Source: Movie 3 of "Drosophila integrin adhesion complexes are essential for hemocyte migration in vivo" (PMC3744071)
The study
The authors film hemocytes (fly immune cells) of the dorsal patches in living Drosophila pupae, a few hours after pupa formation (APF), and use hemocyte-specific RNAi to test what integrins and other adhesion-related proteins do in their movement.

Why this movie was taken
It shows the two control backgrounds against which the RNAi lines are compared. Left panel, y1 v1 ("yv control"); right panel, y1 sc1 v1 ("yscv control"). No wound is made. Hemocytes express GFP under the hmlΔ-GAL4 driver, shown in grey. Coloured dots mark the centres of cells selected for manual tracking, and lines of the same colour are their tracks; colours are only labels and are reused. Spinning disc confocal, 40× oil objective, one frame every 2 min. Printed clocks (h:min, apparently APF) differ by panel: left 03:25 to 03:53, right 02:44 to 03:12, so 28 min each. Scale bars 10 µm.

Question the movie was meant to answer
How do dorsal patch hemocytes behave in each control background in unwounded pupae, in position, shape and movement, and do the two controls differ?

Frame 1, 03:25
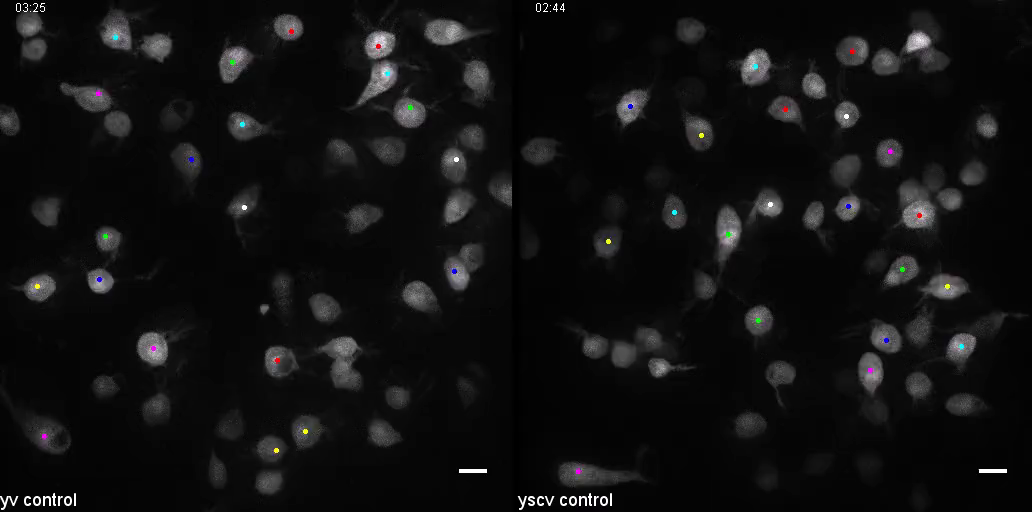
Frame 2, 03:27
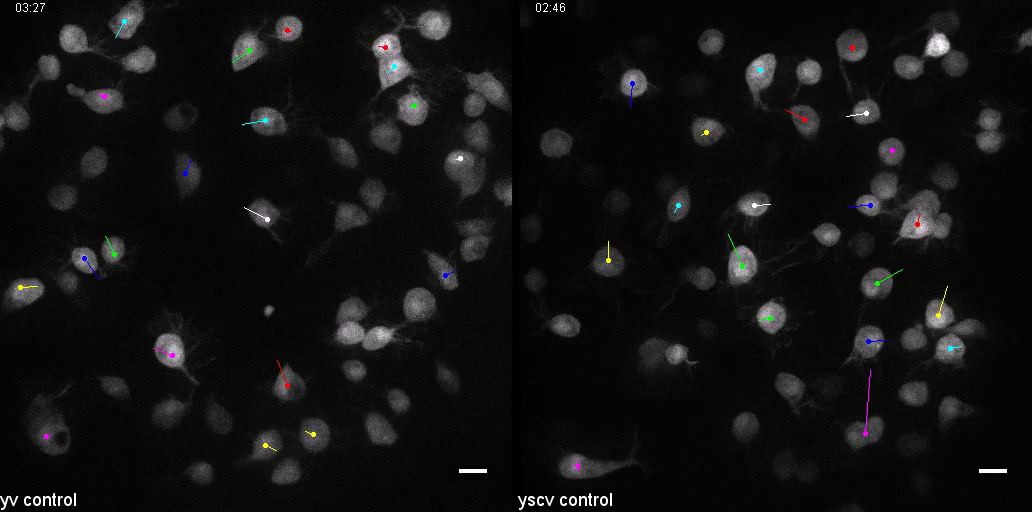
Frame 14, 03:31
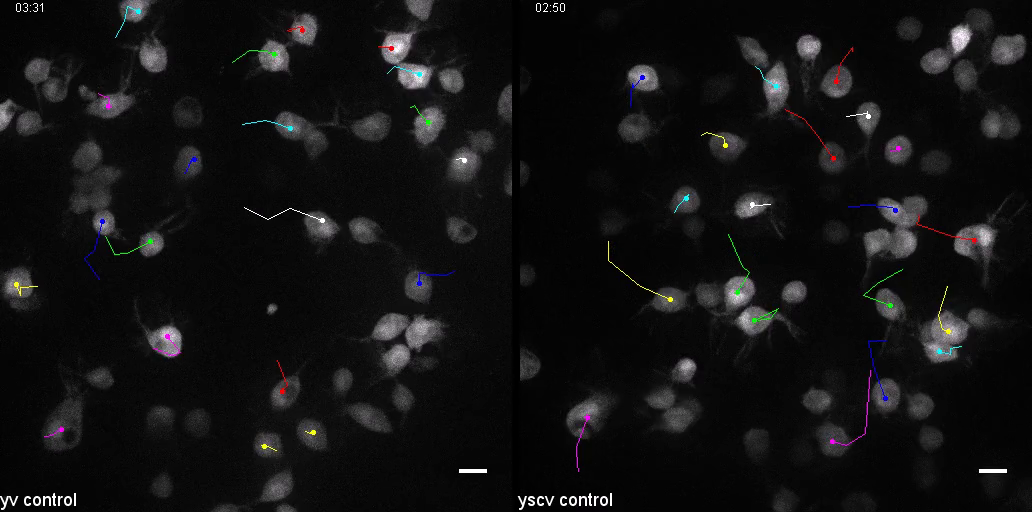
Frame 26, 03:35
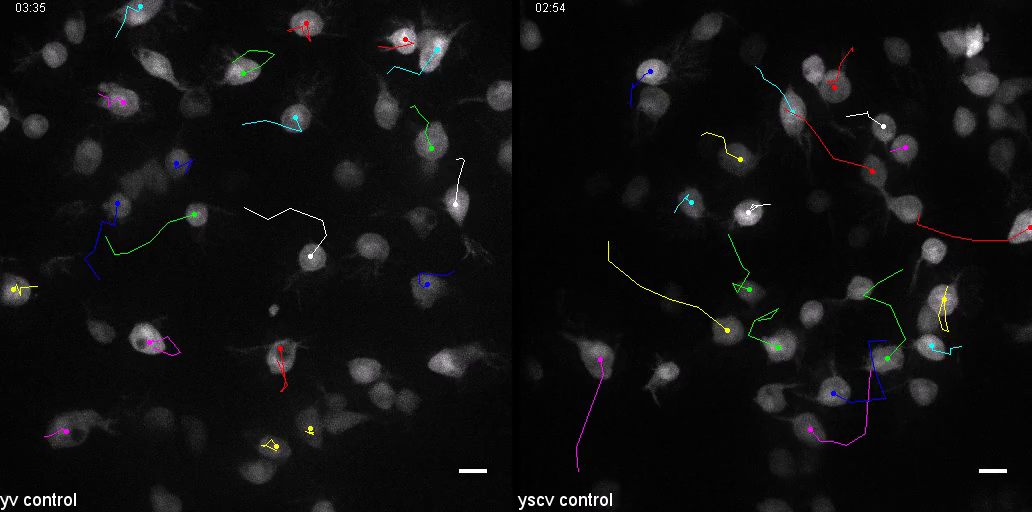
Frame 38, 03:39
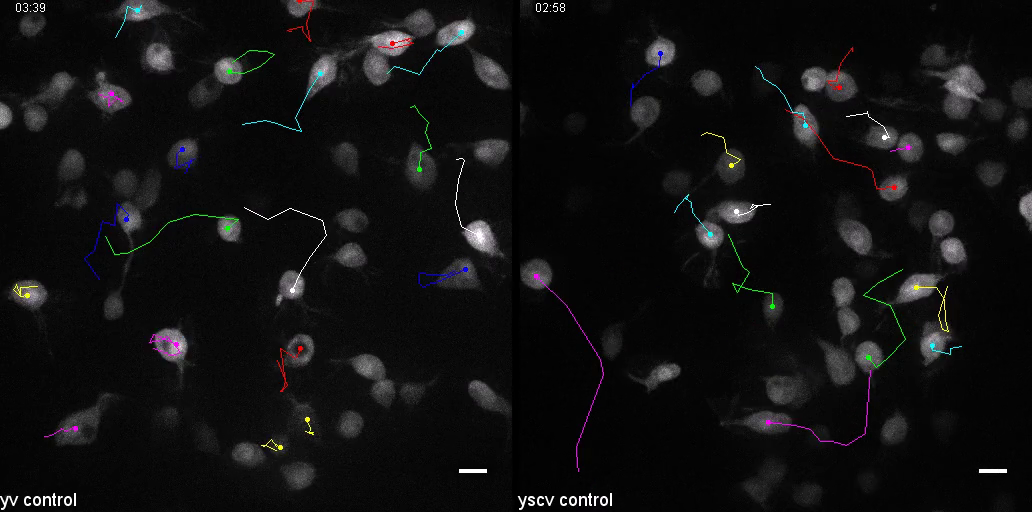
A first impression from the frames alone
A shared directional bias may be hidden in tracks that look uncoordinated. The notes call the directions uncoordinated. Read by eye from the contact sheets, however, about 16 of 20 yv tracks end displaced toward the same lateral side of the image. In yscv about 17 of 20 end displaced toward the lower side and about 14 of 20 toward that same lateral side. Several of these displacements are only a few pixels. Cells reverse and wander from step to step, so the bias shows only in net displacement. Bulk drift is a weak explanation in yv: a small GFP-positive body stays almost fixed from 03:25 to 03:37, and one tracked cell ends where it began. Hemocytes could be following a weak cue or the edge of the patch. In yscv the pattern also resembles convergence on the middle of the field, which could arise if cells leaving the field are tracked for less time or not chosen.

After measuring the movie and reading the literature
One-way bias of hand-tracked fly immune cells
The 20 hand-tracked immune cells in each control film do end up displaced mostly one way, but the cells that were not hand-tracked do not clearly share it (23 of 46 tracks in one film, 22 of 39 in the other), so no guiding cue is shown, and chance, choice of cells and sample drift cannot be separated.

Three decisive tests could not be run: mounting orientation is not given, yscv has no fixed landmark, and each control is one pupa whose film is reused in Movies 4-7. The cause of the bias therefore stays open.

Dorsal patch hemocytes start crawling about two hours after pupa formation, and the source paper calls this random. The first reader saw that hand-tracked control cells tend to finish on one side of their start. That is correct: 16 of 20 yv cells right; in yscv 17 of 20 down and 14 of 20 right. It is marginal in yv (Rayleigh p=0.055) and clearer in yscv (p=0.006).

A cue should move the neighbours too. An automatic tracker that matches 97% and 96% of manual steps and recovers an injected shift found that untracked cells do not clearly follow: 23 of 46 in yv, 22 of 39 in yscv. This is not a clean refutation. At the first frame tracked and untracked cells do not differ significantly, and all yscv cells together keep a downward mean of about 0.35 um/min.

The reader dismissed drift because a small yv body looked fixed. It moves 3.75 um right in 12 minutes; subtracting it leaves 11 of 20 cells rightward (p=0.27). Yet it covers only half the shift, does not significantly follow the cells step by step, and whole-field drift should have carried the untracked yv cells, which did not move right. Random walks cut at the field edge give too small a bias.

Eight RNAi pupae complicate the picture. In five, untracked cells share the tracked cells' direction, which differs in the image between pupae; in three they do not, to 2 SE. Hand selection cannot explain those five. Equal sharing by more and less motile cells, seen in eight of ten pupae, fits passive motion, as does joint stepping in one mys pupa; but in rhea32999 and fit1 the more motile cells carry more of it, which uniform drift does not predict.

For this movie I put non-directed causes (chance, cell choice, drift) at about 65% together, with none shown to be the main one, and active bias at 20%. The paper's three figures and its supplement do not report net direction. That drift can imitate directed migration is known (PMC4334969); lateral dispersal from the patches is known too (PMC3863427). What is left is a count without a cause.

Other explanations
A. Field-edge truncation alone (5%): rotated real tracks cut at the panel edge give a mean bias of 0.8-1.5 um and do not reproduce yscv (R p=0.008) and only marginally yv (R p=0.054, V p=0.024). The null does not model choice of cells.
B. Active shared bias: weak cue, patch edge or tail of dispersal (about 20%). For: yscv direction persists (cosine 0.92); all yscv cells keep a downward mean; untracked cells join in 5 of 8 RNAi pupae; more motile cells carry more in rhea32999 and fit1; shared displacement tends to be larger in faster lines (1.2 um mys val10 to 15.5 um zyxin). Against: 0 of 2 control films show it in untracked cells by 2 SE; yv turns half way; pooled over 10 pupae, motile cells do not carry more (Z=1.25).
C. Convergence on mid-field in yscv (10%): corr(dy, starting y) -0.59, corr(dx, starting x) -0.31, but 8/10 lower-half cells still move down.
Pooled over 10 pupae the tracked cells are not uniform (Fisher p=7e-8, assuming independent cells), so chance alone cannot explain the whole set, though it may explain yv.

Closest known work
Nearest: PMC4334969 (passages read), T cells in lymph node: global drift and a finite field can falsely suggest directed migration; passive particles used for correction. Same pitfall; different animal. PMC3863427 (passages read): hemocytes leave dorsal patches laterally by 2 h APF with 'long-range directed migration' in vivo; nearest biological precedent, no net-vector test in the passages read. PMC12393715 (passages read): early pupal hemocyte population 'not unidirectional'. PMC6101747 (passages read): pupal wound tracking; different question. Left as new: only the count of shared net direction in these pupae, cause unknown.

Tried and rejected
My first reading, drift as the main cause at 60%, was lowered: untracked yv cells do not drift right, and two pupae show motility-dependent shared motion. Edge truncation as sole cause: rejected. Synchrony: no excess in yv or yscv, clear in 1 of 10 pupae; blind to steady drift. Splitting cells by total speed was confounded by the bias itself, so sideways speed with a leave-one-out direction was used. Brightness as depth proxy: untracked bright cells show no rightward bias (0.05, 0.23 px/step). Other small bodies as landmarks: mostly lost, moving or inside cells. Movies 4-7 as control replicates: same films.

